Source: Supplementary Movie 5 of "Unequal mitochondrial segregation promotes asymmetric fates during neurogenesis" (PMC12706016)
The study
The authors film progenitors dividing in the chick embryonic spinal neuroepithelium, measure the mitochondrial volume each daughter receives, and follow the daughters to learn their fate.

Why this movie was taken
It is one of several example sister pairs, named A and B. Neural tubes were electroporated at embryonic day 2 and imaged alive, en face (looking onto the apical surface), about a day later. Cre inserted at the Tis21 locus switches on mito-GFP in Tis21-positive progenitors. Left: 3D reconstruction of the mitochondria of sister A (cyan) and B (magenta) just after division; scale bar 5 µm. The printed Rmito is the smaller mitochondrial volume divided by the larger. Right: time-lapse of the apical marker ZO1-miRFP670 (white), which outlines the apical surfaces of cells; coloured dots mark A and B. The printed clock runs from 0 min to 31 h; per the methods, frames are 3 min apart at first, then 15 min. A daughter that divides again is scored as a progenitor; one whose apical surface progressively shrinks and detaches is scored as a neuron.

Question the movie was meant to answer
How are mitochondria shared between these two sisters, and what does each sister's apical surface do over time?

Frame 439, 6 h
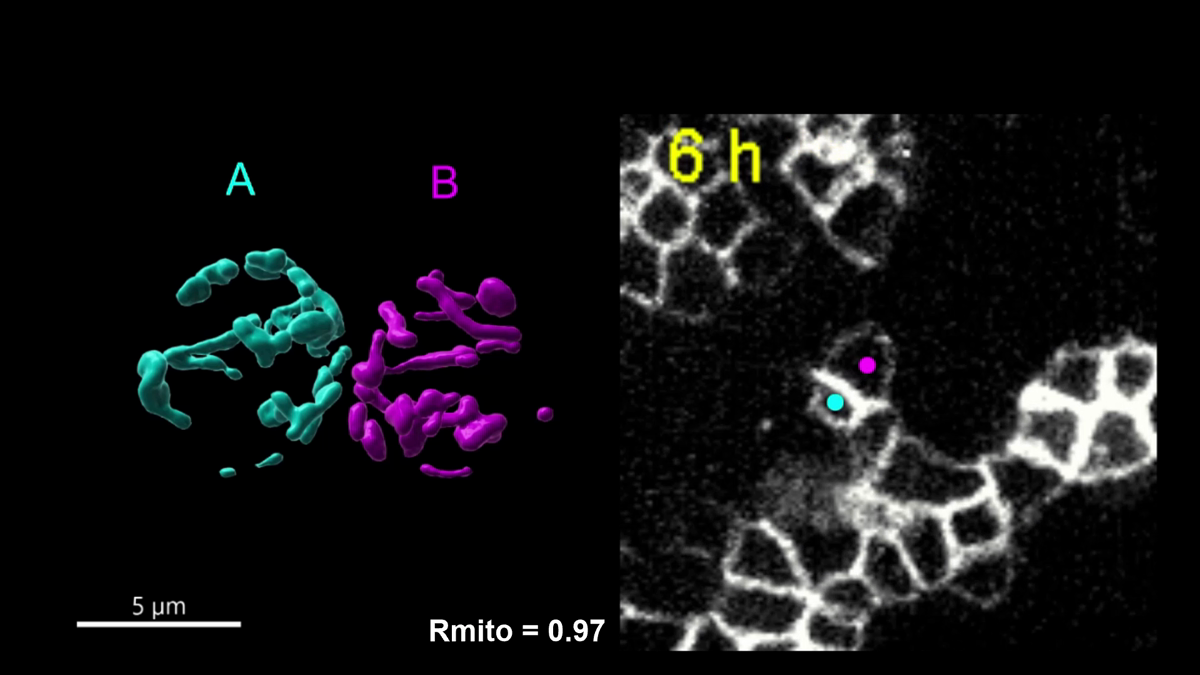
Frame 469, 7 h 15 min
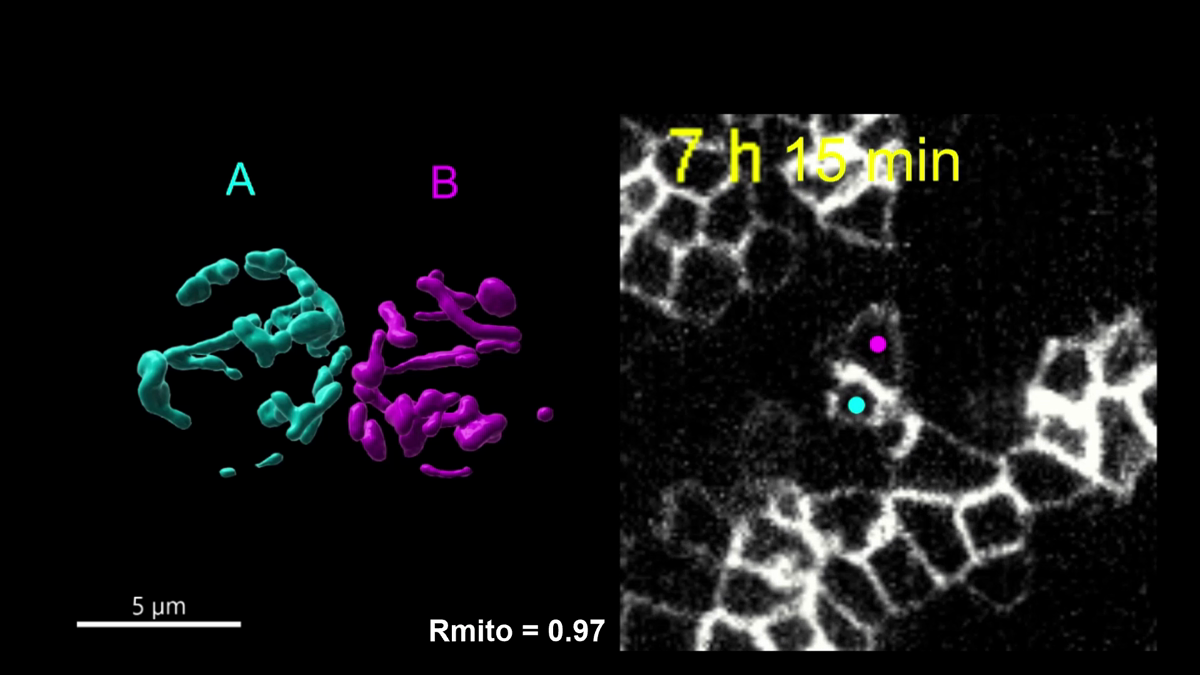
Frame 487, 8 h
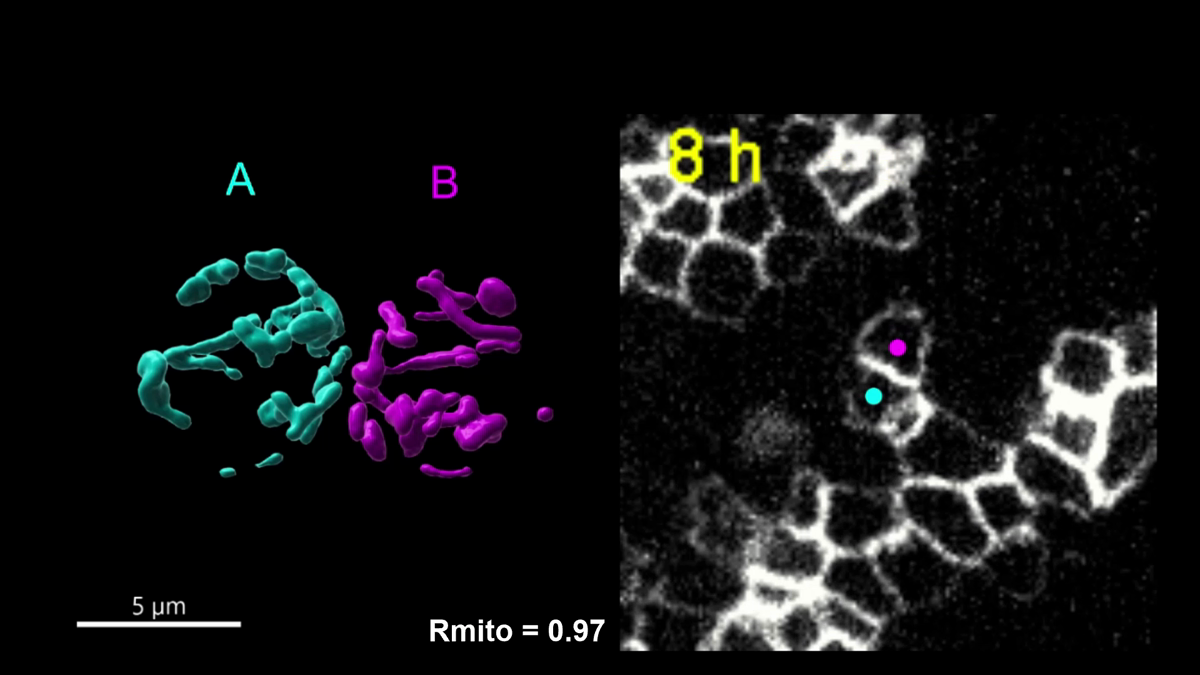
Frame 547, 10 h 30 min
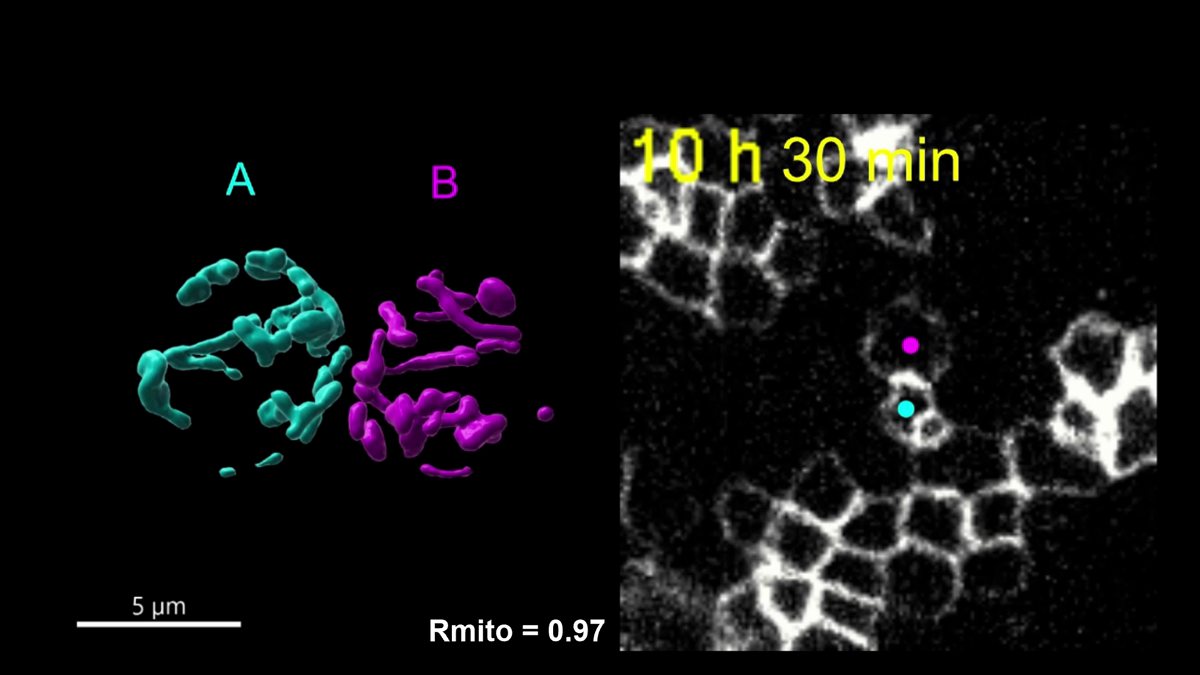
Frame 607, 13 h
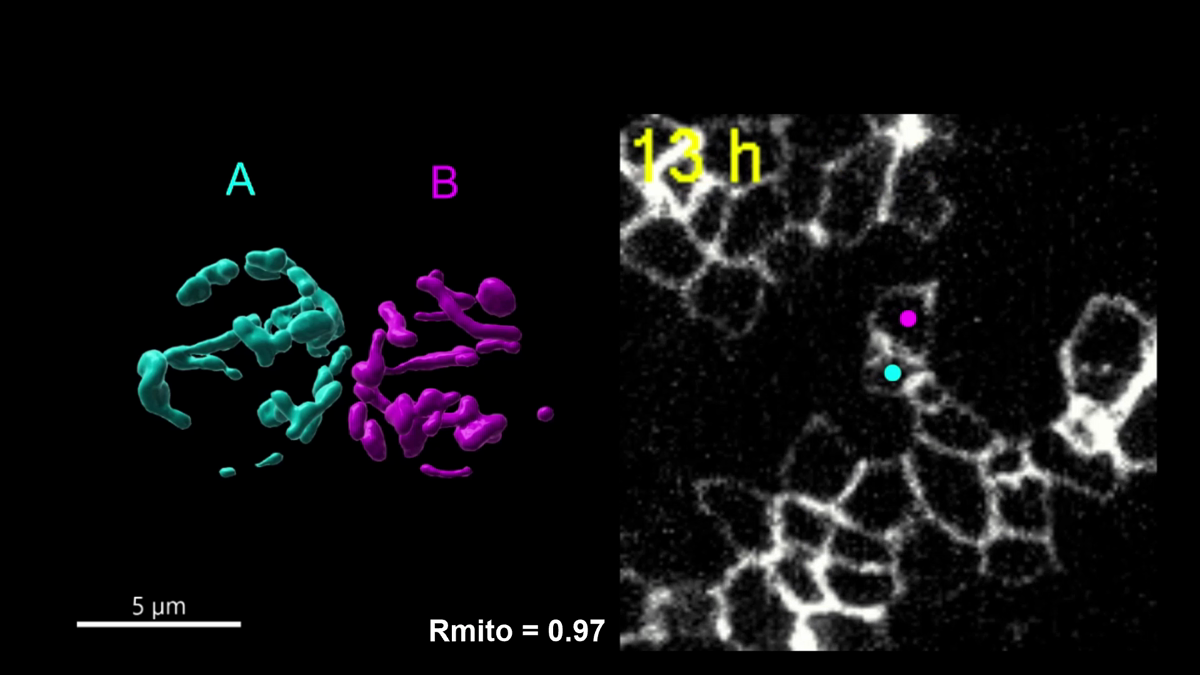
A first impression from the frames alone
The sisters' apical areas appear to swing in opposite directions for hours, then switch to shrinking together before exit. Seen in frames: B is large while A is a tight ring at about 6 h and again at 10 h to 10 h 30 min. A opens around 8 h, after B narrowed at 7 h 15 min, and reopens near 11 h 45 min as B begins to contract. From about 16 h 30 min both faces close together without reopening. Inference: for much of the fluctuating phase the two belts may trade area across their common junction, and the start of commitment may be the moment both contract at once. A change in the sign of the correlation could mark withdrawal better than area itself, which predicted little here. Pulsed apical areas are known in this tissue; a switch in coupling between sisters is not in the background. One pair and a few swings make this tentative.

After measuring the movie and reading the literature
Sister cell surfaces fluctuate; no proven coupling switch
In one pair of sister cells that both became neurons, the exposed surfaces often grew and shrank in opposite directions for several hours before both closed, but 2 of 22 ordinary neighbour pairs were at least as opposed, and no switch to shrinking together could be shown.

Missing tests first: no second neuron-neuron pair was available, the border could not be cut, and after about 17 h the dots hide the faces. The proposed switch therefore cannot be tested at the collapse; in the last measurable window before it, the result goes against the switch.

Both sisters leave the apical surface as neurons. I traced their faces every 15 minutes. The swings are real in this one pair: B is large and A small near 6 h, A opens at about 8-9 h as B dips, B expands to about 4,650 px² by 11.25 h while A narrows, and A reopens as B falls. Joint decline starts near 12.25 h, earlier than the lead says.

Coupling is suggestive but not established. Hourly changes correlate at -0.56 between 5 and 11.75 h, negative in 9 of 9 segmentation settings, with phase-randomised p=0.10; over 5-13 h it is -0.33. In favour of the lead, two of eight detrended windows reach p=0.03-0.04, uncorrected, and changes in the two faces' lengths along the pair axis are opposed (-0.58). Against it, 2 of 22 distinct non-sister touching pairs, and 1 of 6 in this movie, are at least as negative. A-B is thus towards the extreme but within the range of neighbours whose tracking was only spot-checked. The progenitor-neuron and progenitor-progenitor pairs lie between -0.14 and +0.12.

The sign is +0.70 at 2-5 h and still -0.66 at 13-16.5 h, negative in 9 of 9 settings, while both faces shrink overall. Positive sliding values at 15-16 h include the collapse.

One-for-one trading is unlikely: combined area ranges from 2,556 to 5,886 px² within 5-13 h. As B lengthens by 26 px along the axis, A shortens by 3 px, and B extends towards the upper cluster. Some exchange across the border remains possible. That each cell fluctuates against all its neighbours and both constrict because both are neurons is inferred.

Supplementary Fig. 4c outlines this pair at a few times, without areas. The nearest paper opened describes asynchronous neighbour oscillation followed by ratchet-like constriction in mouse gastrulation; constriction before delamination is known in chick. What is left is an hours-long trace of one chick pair. Undotted stacks of the paper's 11 NN pairs would settle it.

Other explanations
1. Reciprocal coupling through the shared border that switches to co-contraction at commitment (about 10%). For: r=-0.56 in 9 of 9 settings, opposed axial lengths, two detrended windows, positive sliding values at 15-16 h and r=+0.72 at 11-13 h. Against: p=0.10, r=-0.66 still at 13-16.5 h, positive at 2-5 h, A+B not conserved, no such coupling in the PN or PP pair.
2. Generic reciprocity of cells sharing a border, without a fate switch (about 22%). For: touching pairs are slightly less positive than separated pairs (medians +0.02 of 25 and +0.12 of 28 pairs, p=0.051; sisters included, pairs share cells), and opposed lengths in A-B. Against: touching windows range from -0.87 to +0.69.
3. Measurement artefact for much of the correlation (about 8%): dots cover small faces, B's outer border is faint at 11-11.5 h, and a shared dip at 4-4.25 h may inflate the early positive value. Against: the main swings are plain by eye.

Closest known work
PMC10171865 (opened by keyword) is nearest: ingressing mouse epiblast cells show asynchronous area oscillation among neighbours, some contracting together and others expanding, then ratchet-like constriction with reduced expansion. Same: fluctuation, then constriction with little reopening. Differs: tissue, minutes not hours, no sister pairs in the passages read.
PMC5945229 (opened by keyword): in chick neural tube, apical area falls before N-cadherin loss and delamination; no time-resolved sister coupling in the passages read.
PMC4656187 (opened by keyword): in fly amnioserosa, neighbours with opposite myosin phase deform more.
PMC5653239 (opened by keyword): acto-myosin constriction during chick neuronal delamination.
Left as new: an hours-long area trace of one chick NN sister pair.

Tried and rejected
Watershed segmentation split or leaked faces and was dropped. First neighbour-tracking run crashed and was rerun. A line-profile measure after 12 h jumped between borders and was not used. Lag analysis gave +0.70 at 1.5 h and -0.61 at -1 h, with too few swings to interpret. My earlier draft gave B's rise as 2,600-3,300 px² ending at 5,100-5,800; 3-frame medians give about 2,240, ending at 4,650.

